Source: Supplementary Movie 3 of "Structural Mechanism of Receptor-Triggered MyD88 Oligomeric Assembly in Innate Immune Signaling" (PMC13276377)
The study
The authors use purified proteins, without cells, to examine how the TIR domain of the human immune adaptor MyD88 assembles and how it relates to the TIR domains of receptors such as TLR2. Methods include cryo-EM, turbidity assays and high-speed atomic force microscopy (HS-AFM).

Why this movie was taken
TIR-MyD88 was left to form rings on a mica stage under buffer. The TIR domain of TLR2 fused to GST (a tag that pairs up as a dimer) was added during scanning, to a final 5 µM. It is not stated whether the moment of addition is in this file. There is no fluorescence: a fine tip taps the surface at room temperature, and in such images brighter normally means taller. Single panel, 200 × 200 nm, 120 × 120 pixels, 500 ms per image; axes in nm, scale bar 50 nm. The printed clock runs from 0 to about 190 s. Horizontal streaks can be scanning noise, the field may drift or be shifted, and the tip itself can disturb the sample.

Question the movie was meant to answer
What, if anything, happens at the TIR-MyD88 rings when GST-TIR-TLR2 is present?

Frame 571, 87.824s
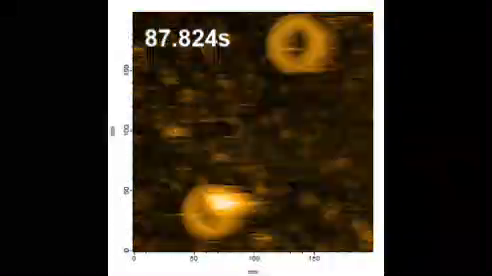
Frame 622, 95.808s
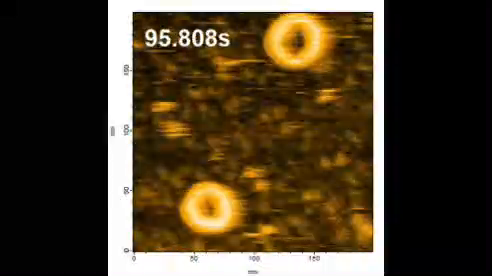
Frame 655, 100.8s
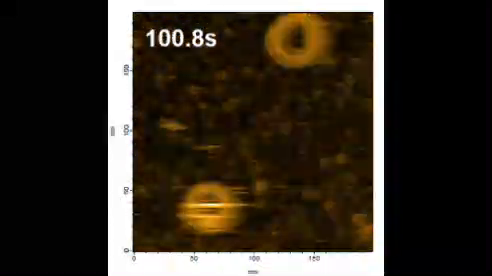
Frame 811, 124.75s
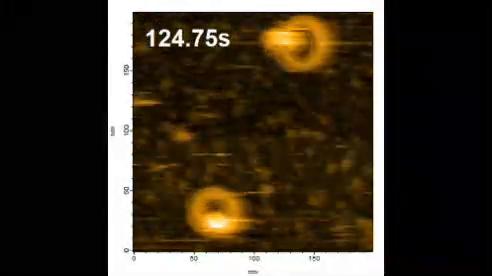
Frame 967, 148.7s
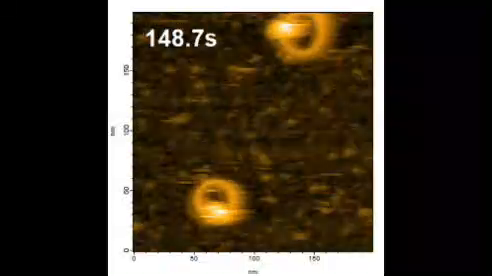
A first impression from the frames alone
A tall mass relocates along the ring and leaves whole wall behind. Seen: the mass on ring 1 is on one arc at 113.8 s, appears as tall lines at more than one place at 119.3 s, and is on a neighbouring arc by 124.3 s, with continuous wall at the old site. It then stays there for over a minute. Inference: paired TIR domains could step along repeated sites by releasing one contact at a time, or a clump could unbind and rebind nearby. The move coincides with a field shift of about 10 nm, so tip pushing is a strong rival.

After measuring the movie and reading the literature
A lump changes place on a protein ring
In one atomic force microscopy movie, a tall lump seen on the lower edge of a MyD88 TIR ring is replaced within about three seconds by one on the left edge while the wall underneath stays whole, and one event cannot show whether a single particle moved, was pushed by the tip, or was swapped for another.

The tests that would decide the mechanism, changing tip force or scan direction and following labelled TLR2, cannot be run on these files. What follows rests on one sustained relocation, on one of two rings, in one movie.

The change of place itself is clear. A lump was on the lower arc of ring 1 in 10 of 10 scans from 108.9 to 114 s and in 6 of 7 from 114 to 117.6 s. It was on the left arc in 56 of 56 scans from 120.5 to 148 s. Neither arc was raised in 75 of 75 earlier scans. The wall at the old place returned to its level before binding, 0.83 against 0.88, and the far wall did not change.

The move is not simply the field shift. The first panel jump, at 116.3 s, left the lump where it was. After the second, within image 117.8 s, it was still low at 118.3 s and settled on the left at 120.8 s. The shift may have loosened it.

What happened in between is ambiguous. Of 6 transition scans, 1 shows the bottom only, 2 the left only, 2 both and 1 neither. One particle caught twice by the moving tip could give both; so could two particles. The empty scan favours loss and replacement. An excursion to the left and back before the move favours one loose particle.

Two of my first arguments did not survive checking. The fall in angular jitter from 23 to 5 degrees is partly geometry: measured in nanometres, only the last 7 scans before the move are more mobile than those after it. The apparent jump from inner rim to outer flank depends on the method, and the stationary lump on ring 2 lies just as near the centre.

I favour displacement of one weakly held particle, perhaps helped by the tip, at about 50%. Exchange is about 35% and unassisted stepping about 12%. Scanning tips can dislodge even strongly bound protein, but the paper estimates small forces, the direction is mixed, and ring 2's lump stayed put under the same scanning.

The source paper reports topping and its frequency. Fig. 6b appears to show only the later position, and Supplementary Fig. 9 an averaged lump with TLR5. I found no relocation in the passages read. Movie 1 has no TLR2 and no valid quantitative control here.

The observation holds. Its cause is untested, and no claim about TLR2 in general follows.

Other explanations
1. Exchange: one particle leaves and another binds on the left. About 35%. For: 5 µM in solution; about 5 arrivals after 100 s (ring 1 at 101.3 and 107.8 s; ring 2 at 100.9, 123.8, 156.7 s); neither site bright in 1 of 6 and both in 2 of 6 transition scans. Against: a rough chance near 0.1 that an independent arrival falls in a 3 s window (inference from 5 events); leftward excursion and return before the move.
2. Spontaneous stepping by a bivalent dimer while attached. About 12%. For: paired fusion binds often and repeated sites exist (Fig. 6e). After correction, the radius no longer argues against it. Against: no discrete steps resolved, one event, one bare scan, no force test.
3. Carriage on the tip. About 2%. For: ring 1 gains a mass at 107.8 s as ring 2 loses one; lines on ring 2 at 117.8 s when ring 1 is bare. Against: no evident broadening of both rings.
4. Field shift or splice alone. About 1%. Position is measured relative to the ring; the first shift moved nothing; the settled move comes 2.5-3 s after the second. A shift could still have loosened the lump.

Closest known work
- Nearest opened: PMC7496922 (passages), HS-AFM on DNA origami: the tip dislodges even streptavidin from biotin, single-point binding more than two-point. Same: tip effects on bound protein and valency. Differs: occupancy of fixed sites, no relocation. What is left as new is one observed change of place of a lump on a MyD88 TIR ring, mechanism unknown.
- PMC13276377 (source; opened): the binding and the later position; no movement.
- PMC12363965 (opened, passages): HS-AFM of transient XCAP1 particles on actin, dwell 0.2-1 s. Differs: no relocation seen in those passages.
- PMC11394124 (opened, passages): TLR2 TIR nucleates MyD88 TIR crystals. Differs: no motion of bound TLR2.
- PMC7305102 (abstract only): antibodies on DNA-origami epitopes.
- Memory lead only, not found in searches: antibodies walking on antigen lattices by HS-AFM.

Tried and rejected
- Inner-rim to outer-flank path: withdrawn. Radius depends on method, and ring 2's stationary lump has the same small radius.
- Two clear states, mobile then anchored: withdrawn. The nm step at 108.9-114 s overlaps that after the move.
- Pure field shift: rejected, ring-relative tracking.
- Loss of the old wall: rejected (0.88 before, 0.83 after).
- Repeated decoded frames: about 1 in every 14 kept, removed.
- Summed excess as particle count: weak, display scaling varies and the 120.3 s fit is off-centre.
- Peak-to-wall ratio as a Movie 1 control: failed its positive control (1.53, 1.49, 1.48 in Movie 3 with and without a lump), not used.

